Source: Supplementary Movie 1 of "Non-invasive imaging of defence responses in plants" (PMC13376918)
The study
The authors engineer plants that glow by themselves through the fungal bioluminescence pathway, with the luciferase gene placed under hormone-responsive promoters, and use ordinary cameras to image jasmonic and salicylic acid signalling during development, wounding, and pathogen or pest attack.

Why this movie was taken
It tests the jasmonate reporter. The plants are 4-week-old Nicotiana benthamiana carrying luciferase under the jasmonate-responsive promoter pORCA3 (pORCA3-nnLuz); the other pathway genes are expressed constitutively. Light can also depend on tissue metabolism. Four groups of about four plants, labelled in the frames: infiltration with buffer (upper left), Pseudomonas savastanoi, hemibiotrophic (upper right), Pectobacterium carotovorum, necrotrophic (lower left), Agrobacterium tumefaciens (lower right). False colour shows luminescence intensity, from black/purple (low) to yellow/white (high); colour bar 47 to 382, units not given. One 30 s exposure every 30 min; printed clock 0 to 48 hours. No scale bar.

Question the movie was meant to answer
Does luminescence from the jasmonate reporter change after infiltration with buffer or each bacterium, and if so when, and in which parts of the plants?

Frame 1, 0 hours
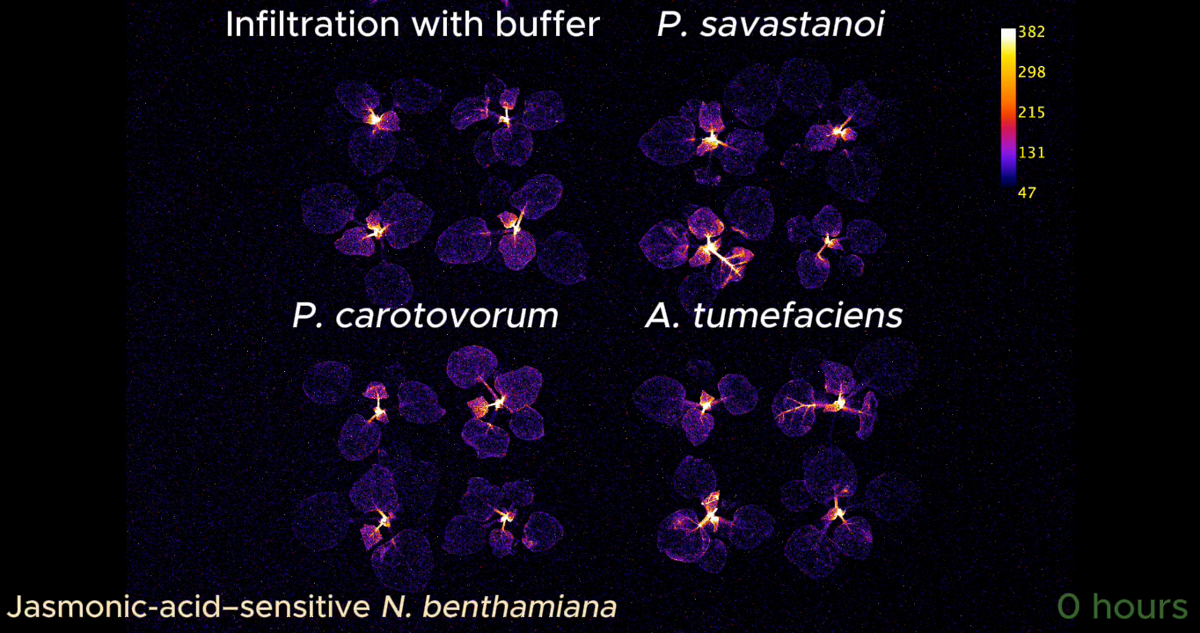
Each plant is a young rosette whose cells run the fungal light pathway: hispidin is made from caffeic acid and hydroxylated to the luciferin, which the luciferase nnLuz oxidises to emit light. Only nnLuz is under pORCA3. In known jasmonate signalling, JA-Ile binds COI1, JAZ repressors are degraded, and freed MYC-type factors activate such promoters. Brightness should therefore rise with jasmonate response, but it also depends on caffeic acid supply, oxygen and NADPH.

The experiment asks how this output differs between the mechanical insult of infiltration, shared by all groups, and bacteria with different lifestyles. Necrotrophs that degrade cell walls typically provoke jasmonate signalling, whereas hemibiotrophs often engage salicylic acid, which can antagonise it.

At clock 0 the plants share a developmental pattern: the shoot apex, youngest leaves and adjoining petioles glow strongly in all four groups, while expanded blades are near background. The study's constitutive-luciferase plants are also brightest at the apex and petioles, so this pattern alone does not show higher jasmonate there; rich phenylpropanoid metabolism and thick, overlapping young tissue probably contribute, with any basal pORCA3 activity on top. A few plants already have bright leaf veins, notably one in the P. savastanoi group and one or two in the A. tumefaciens group, so baselines differ between individuals. No group-wide response is distinguishable yet, and the frame does not identify the infiltrated leaves.

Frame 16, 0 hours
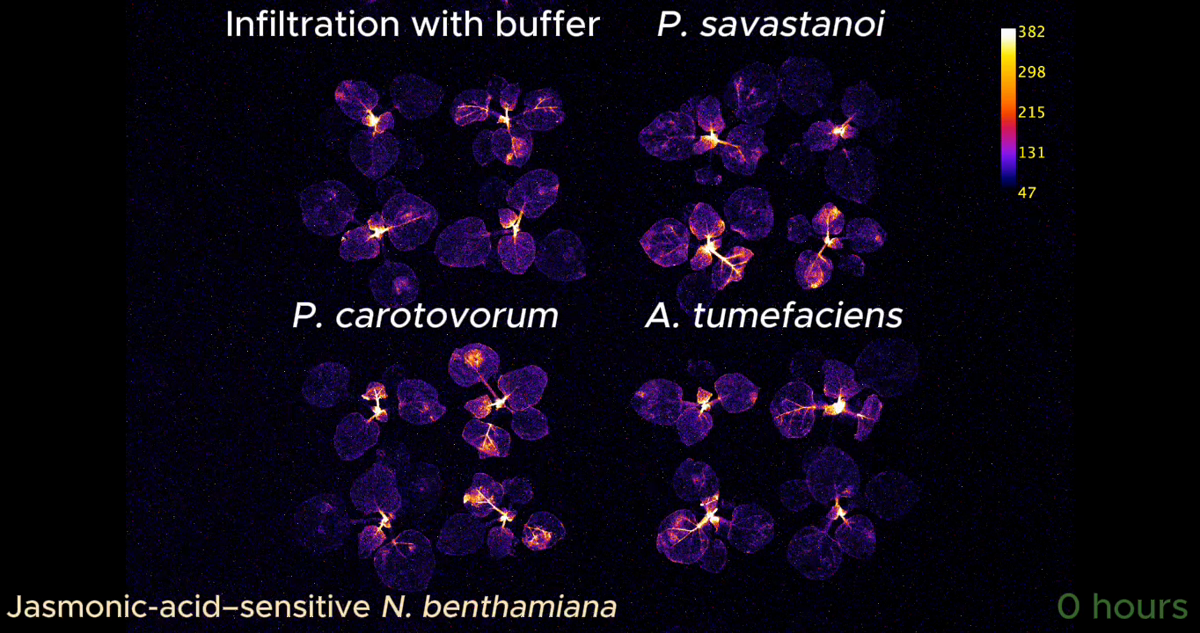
Cells in discrete parts of the expanded leaves have raised their light output in all four groups, buffer included, so this first response probably reflects the shared injury of infiltration. Patches appear in the blades and brighten in place rather than sweeping across the leaf. They probably mark the infiltration sites, which the first frame could not show. In several leaves the veins draining these areas also brighten. The patches are strongest in two P. carotovorum plants and one P. savastanoi plant and mostly faint in A. tumefaciens, but plants within a group differ too much to call a pathogen effect.

The printed clock is about to step from 0 to 2.5 hours, and five exposure intervals have passed, so this response has had about 2.5 hours, with the first patches visible by about 1 hour. Wounding is known to raise JA-Ile within minutes and early jasmonate genes within tens of minutes, so new pORCA3-driven nnLuz is plausible. It is not the only source: in the study's constitutive-luciferase plants, infiltrated sites glow from the first frame in every group, so injury probably also raises substrate or oxygen supply to luciferase already present. Bacterial multiplication is unlikely to matter much yet, though bacterial elicitors could contribute.

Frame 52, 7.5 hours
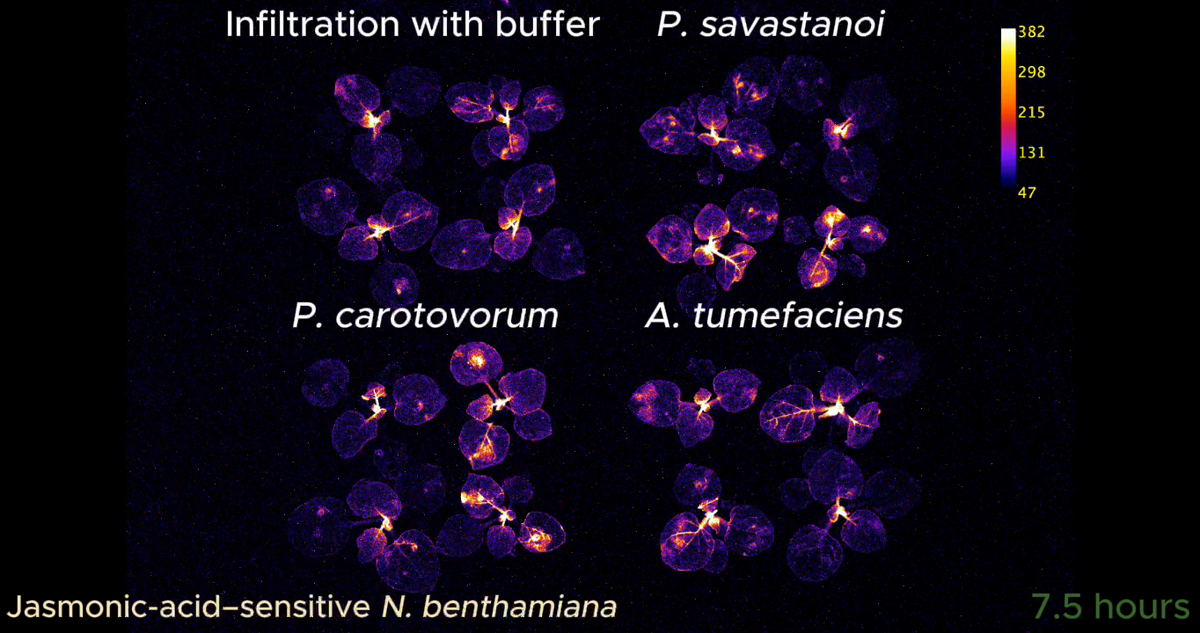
Cells around discrete points in the expanded leaves are strengthening their response, and bacteria now appear to add to the injury response shared by all groups. In *P. savastanoi* plants, previously dim blades develop compact foci, faint by 2.5 hours, clear by 5 and brightest around 7.5, roughly twice the local light they had at 2.5. Two *P. carotovorum* plants intensify existing patches to near the top of the scale by 5 hours and hold them, while weaker sites on their neighbours already pass a peak. Buffer leaves also gain small, mostly weaker spots, while *A. tumefaciens* leaves show modest, patchy increases. Overlap between plants still precludes a firm ranking.

These compact foci probably mark infiltration points better than some of the diffuse patches. Hours-long buildup fits pORCA3-driven nnLuz accumulation, perhaps sustained by bacterial elicitors or, for *P. carotovorum*, by cell-wall fragments, which are known to trigger defence (PMC3678301). In the study's constitutive-luciferase plants, discs around the *P. savastanoi* and *P. carotovorum* infiltration points turn dark near 7.5 hours, some keeping a bright centre, so infiltrated tissue may already be failing here too, unseen where the blade is dim.

The response stays largely local: foci brighten without a travelling front, and some veins in buffer and *P. savastanoi* leaves dim. Apices remain bright, so no new systemic response is evident.

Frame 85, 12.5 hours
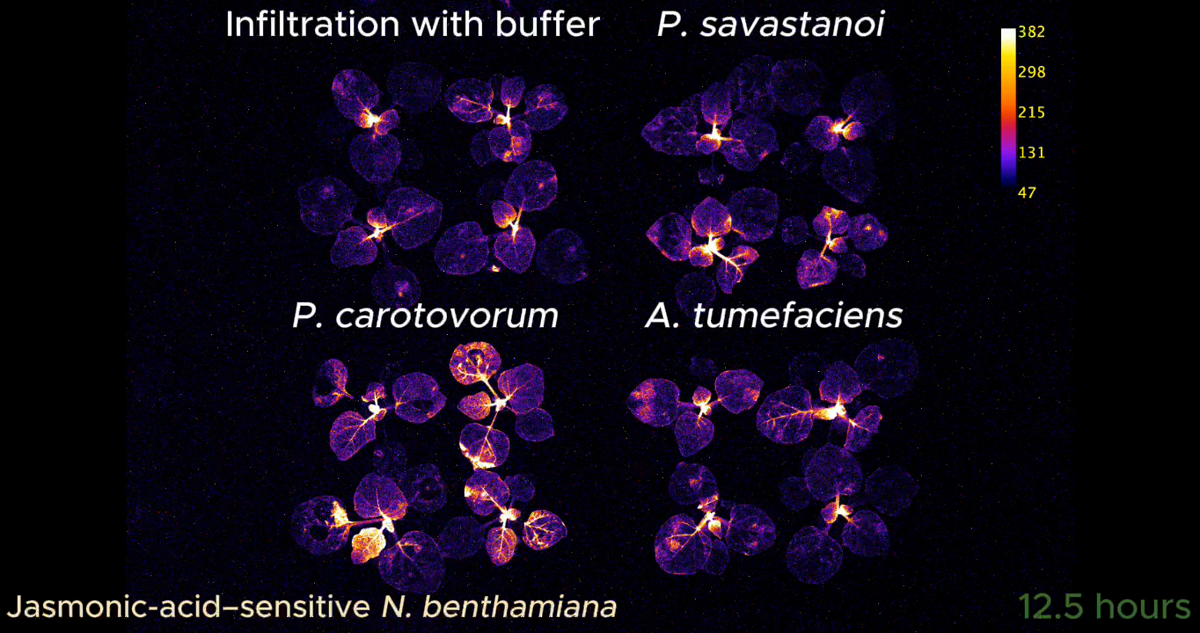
The *P. carotovorum* plants are shifting from local foci to a spreading response, while cells at the original sites go dark. In several leaves, the bright centre gives way to a dark spot, clearest in one leaf ringed by brighter tissue. Veins and petioles brighten from about 10 hours, fastest near 12.5 hours, and one young leaf without an earlier focus becomes bright almost throughout within about an hour.

Pectinases from this soft-rot bacterium probably macerate the centres, and dying cells lose the NADPH and metabolism that light requires, so darkness there need not mean low jasmonate; constitutive-luciferase plants develop the same dark lesions. Surrounding cells probably respond to wall fragments and damage signals, and the veins suggest vascular relay, though bacterial spread or altered caffeic acid supply is possible.

*P. savastanoi* foci, brightest near 7.5 hours, now fade in several blades. Local cell death or metabolic failure is the leading explanation, because the infiltrated discs also go dark in this study's constitutive-luciferase plants, where promoter antagonism should not act. Salicylic acid signalling is probably engaged too: in the study's pWRKY70 reporter plants, *P. savastanoi* sites light up by 5 hours and later darken inside a bright rim. Antagonism could therefore add to the loss.

Buffer and *A. tumefaciens* plants change little, so the spread is not explained by infiltration injury alone.

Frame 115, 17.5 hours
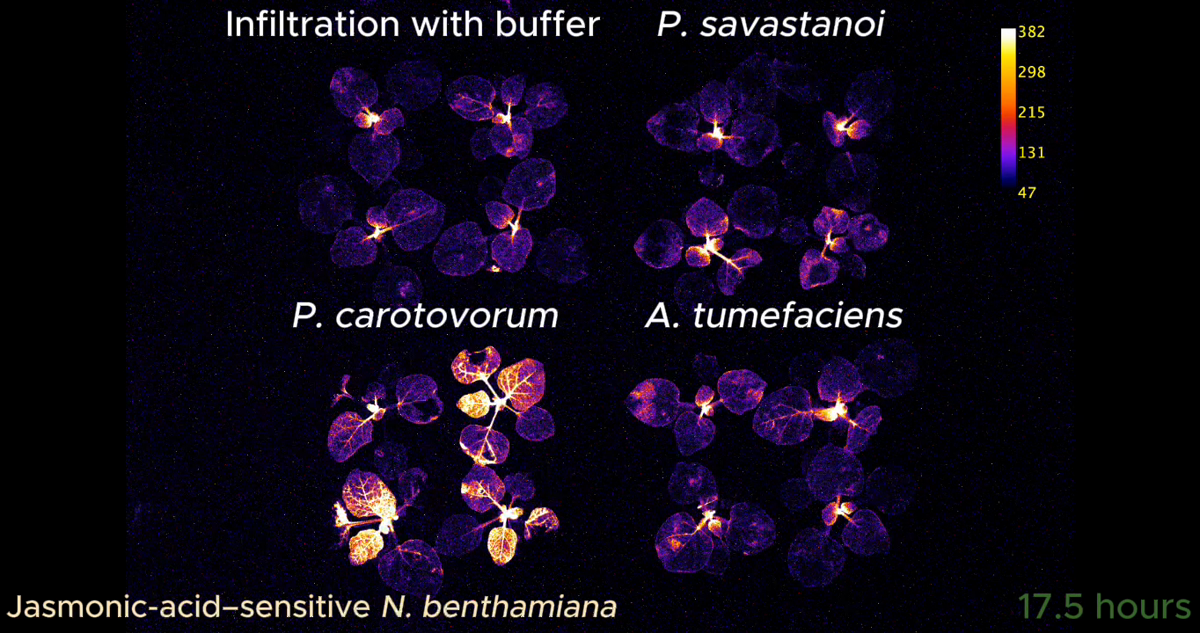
The *P. carotovorum* plants now respond well beyond their decaying infiltration sites. In one plant, a leaf without a dark lesion brightens along its veins and then across the blade, while a younger leaf nears the top of the scale; a second plant's young leaf rises in the same hour. In a third, a large leaf brightens first near its base, then abruptly across most of the blade within an hour, while the clock reads 17.5 hours. This pattern suggests signals arriving through the petiole and veins, probably triggering local JA-Ile synthesis and pORCA3 activity, though bacteria in the xylem or water stress could contribute. In the study's constitutive-luciferase plants some leaves beyond the lesions also brighten, but by less than twofold, whereas these blades rise at least fivefold. Increased substrate or oxygen supply therefore probably adds to new luciferase, and the suddenness of the jumps makes such a contribution likely. The response is uneven: some leaves on these plants stay dim.

Meanwhile, dark lesions widen and reach the margins, and several infected leaves shrink to bright remnants, consistent with maceration outpacing the living cells that can emit light.

*P. savastanoi* blades fade further, and dark centres ringed by faint tissue now show on several plants, so local cell death probably explains much of the loss. Buffer leaves dim slightly; *A. tumefaciens* plants remain nearly steady, apart from one modestly brighter patch.

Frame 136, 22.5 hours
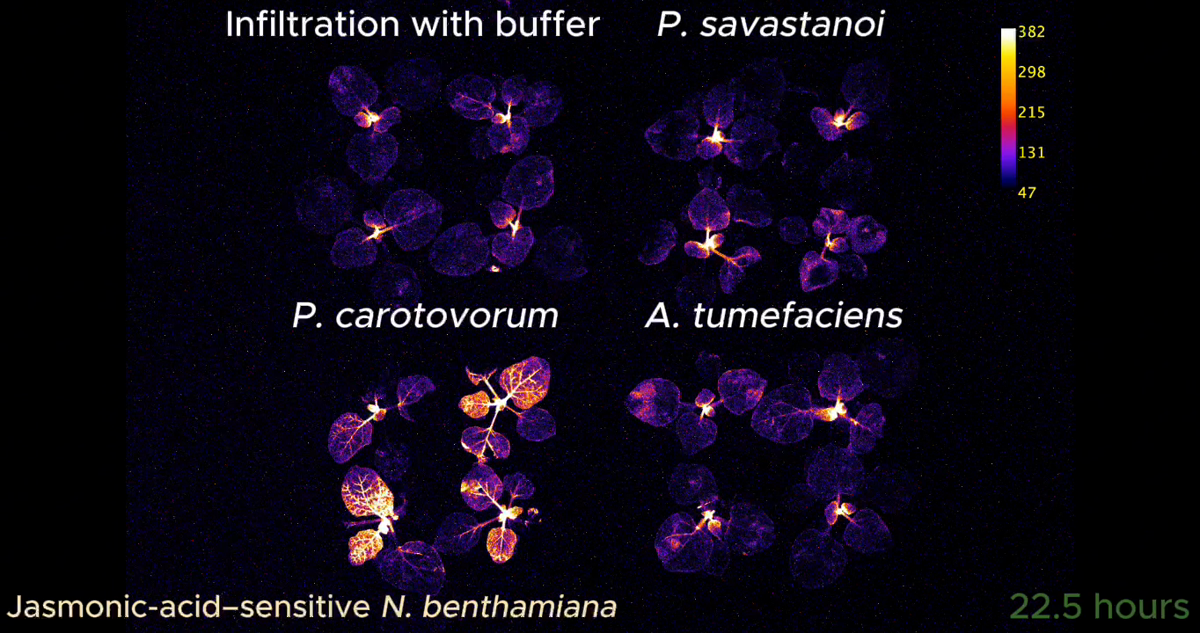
The *P. carotovorum* plants are now losing infected tissue faster than they recruit new responding tissue. In the upper right plant of that group, the leaf that had been a bright ring around its lesion collapses to a small remnant on a glowing petiole. In its neighbours, one blade shrinks to about half and another breaks into fragments. Loss is progressive and moves from lesion toward leaf base, as expected if pectinases keep macerating tissue. One petiole below a lost blade also dims, so bacteria or tissue collapse may have reached it.

The larger leaves recruited earlier mostly hold their light, with veins outshining the blade, which suggests continuing pORCA3 output or long-lived nnLuz. Two smaller ones lose roughly a third to nearly half of theirs, perhaps from declining substrate supply or stress. A dim leaf on a strongly responding plant stays dim, so the signal still reaches leaves selectively, possibly following vascular connections.

*P. savastanoi* blades continue to fade, and some now fold or narrow, while their apices stay bright. Buffer and *A. tumefaciens* plants keep their patterns but each lose about a quarter of their light. Constitutive-luciferase plants dim over the same hours, so this shared decline probably reflects substrate supply or metabolism and not only falling jasmonate response.

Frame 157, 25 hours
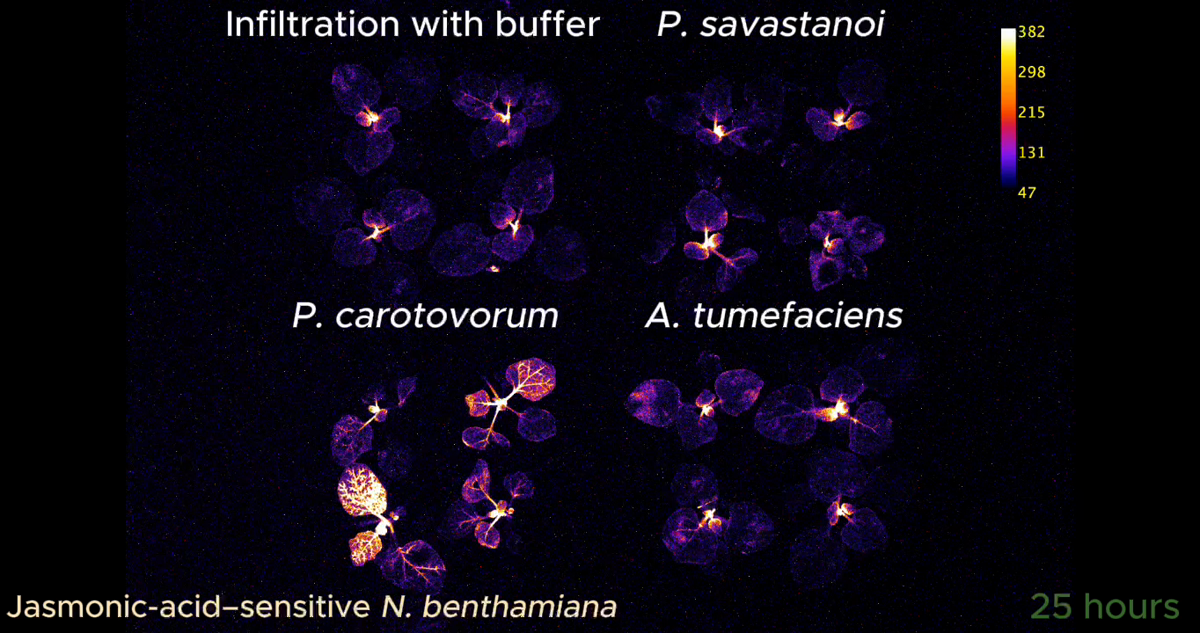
The *P. carotovorum* plants are diverging: in some, leaves recruited earlier now lose output, while one plant's response intensifies near the top of the scale. In the lower right plant, a young bright leaf dims steadily across its blade before its leaves abruptly narrow and change position near 25 hours, suggesting wilting. Fading before collapse points to failing metabolism or substrate supply, perhaps as rot disrupts water transport, though declining pORCA3 activity could also contribute. Its neighbour above loses the last blade remnant, leaving a glowing petiole stub, and its largest leaf dims between veins that stay bright.

The lower left plant's large leaf brightens further over much of its blade, and an adjacent, formerly dim leaf brightens along its veins, so recruitment continues there, probably through the vasculature.

*P. savastanoi* blades fade further and more of them narrow or crumple, which supports tissue collapse as a contributor, while apices stay bright. Because several blades shift together late on, leaf movement or handling may exaggerate this. Buffer and *A. tumefaciens* plants lose about another fifth of their light without collapsing, so their dimming is a background trend and not the infection response.

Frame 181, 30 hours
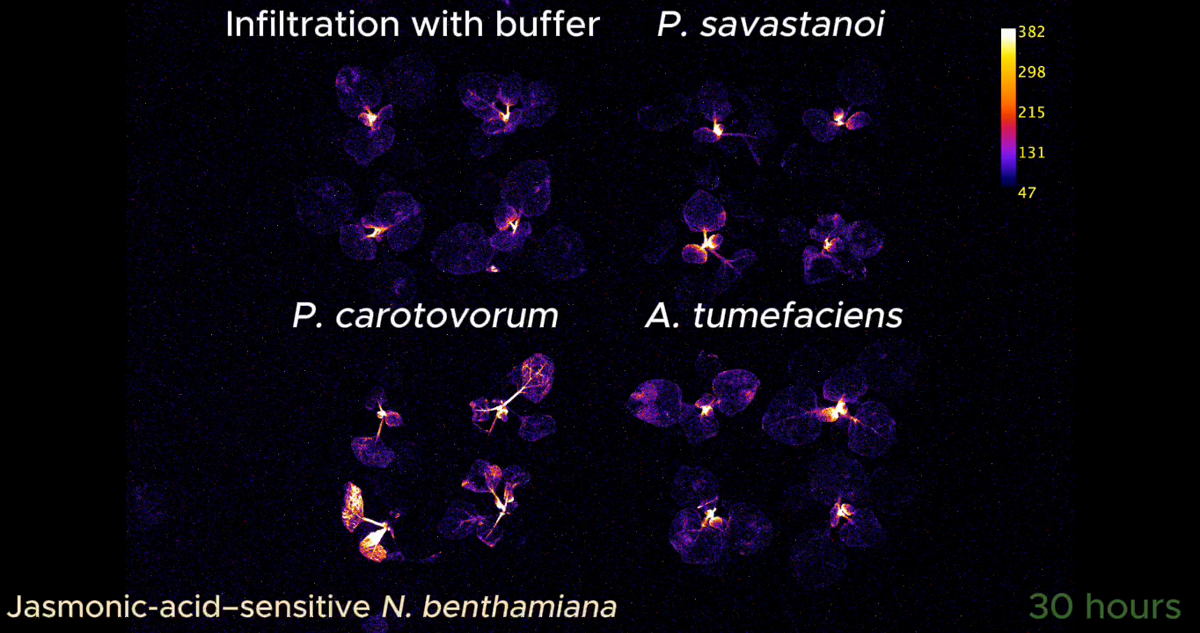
The *P. carotovorum* plants are now losing whole-leaf support, probably because rot in petioles or veins impairs water supply and turgor. In the lower left plant, the strongly responding large leaf abruptly turns nearly edge-on around 27.5 hours, then partly faces the camera again by 30 hours. Much of the group's sudden light loss, nearly 40% in one interval, is therefore blade turned out of view. The leaf stays near the top of the scale, so its cells still have the energy and substrate for light; posture fails before metabolism here, unlike the leaf that faded before collapsing. The adjacent, newly recruited leaf narrows to a faint strip and nearly vanishes, ending its visible response. The lower right plant's leaves also change position abruptly by 30 hours.

In the upper right plant, small blades shrink and the large leaf dims while its midrib and petiole stay bright, perhaps because vascular tissue keeps its metabolism or jasmonate output longer. The upper left plant's remaining blade also contracts.

One *P. savastanoi* leaf narrows at the same time as these shifts, so leaf movement or handling could contribute. Other *P. savastanoi* blades fade further; buffer and *A. tumefaciens* plants dim slightly and by similar amounts, with the *A. tumefaciens* patches still in place.

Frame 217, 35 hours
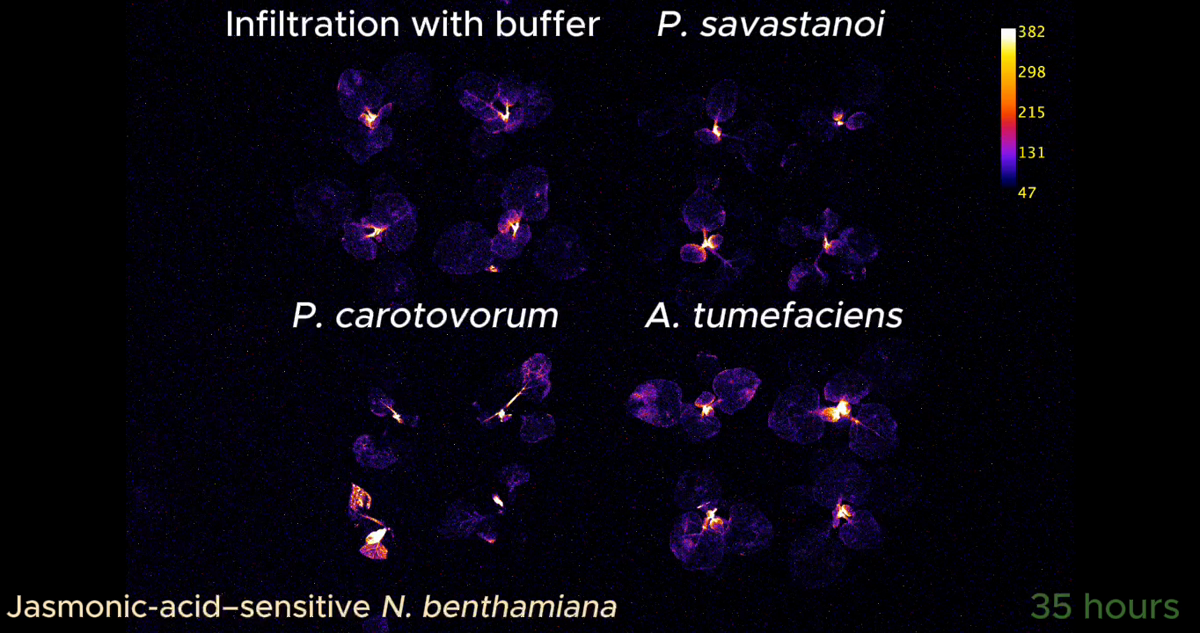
Rot in the *P. carotovorum* plants has probably reached the petioles and crown, so the tissue that carried the response is now failing. In the lower right plant, the petioles and most of the central shoot go dark, fastest around 32.5 hours, leaving a small intense remnant while separated blades still glow faintly and then fade. In the upper left plant, the petiole likewise dims out before the blade it supported. Maceration of these junctions would explain this order: isolated blade cells keep some luciferase, substrate and energy for hours. Vascular tissue therefore does not consistently outlast the blade; it still does in the upper right plant, where the petiole stays bright as the large leaf's veins dim.

The strongest responder, lower left, also declines: its upper leaf shrinks and dims along with its petiole, while the lower leaf's base stays near the top of the scale.

*P. savastanoi* blades fade further, and the intense area at the shoot centres shrinks on all four plants, most in the upper right one, while buffer apices hold. The loss therefore no longer spares the shoot, though systemic failure, spread of the bacteria and hormone signalling cannot be told apart. One plant's leaves also shift. One *A. tumefaciens* plant brightens modestly around its apex, possibly through leaf movement; buffer plants change little.

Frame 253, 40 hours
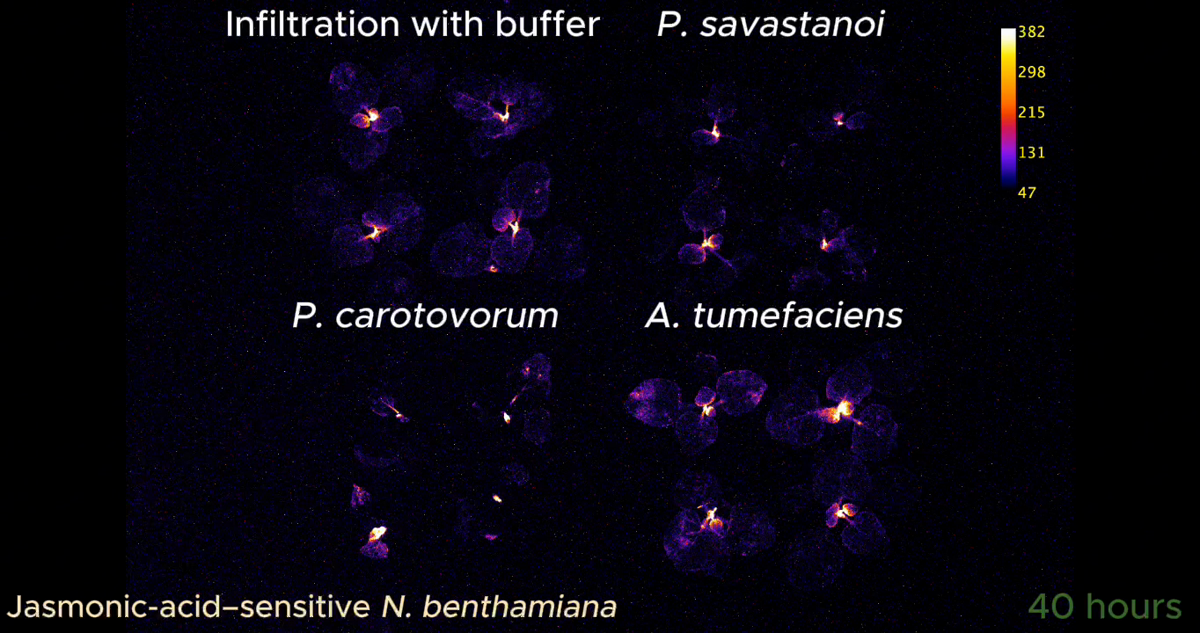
The *P. carotovorum* plants are running out of living tissue that can emit light, leaving small islands around the crown. In the upper right plant, the petiole that had stayed bright dims steadily and thins to a broken strand, while its blade fades except for a few bright points, perhaps surviving vein segments. So the petiole only lagged behind the others. In the lower left plant, the link between the two leaves is weak by 37.5 hours and gone by late in the 40-hour reading, and the upper leaf shrinks to a remnant. Isolated blades beside the other plants sink to near background, consistent with cells exhausting their energy and substrate once cut off.

The crown remnants remain near the top of the scale, though most contract. They may be the last intact cells with high jasmonate output, or simply thick tissue with a high baseline.

*P. savastanoi* blades keep fading, including the lower right plant's, and the intense area at the shoot centres contracts further in most of the group. Buffer and *A. tumefaciens* plants hold their patterns and lose only about a seventh of their light, so a decline in reporter substrate common to all plants cannot explain the collapse.

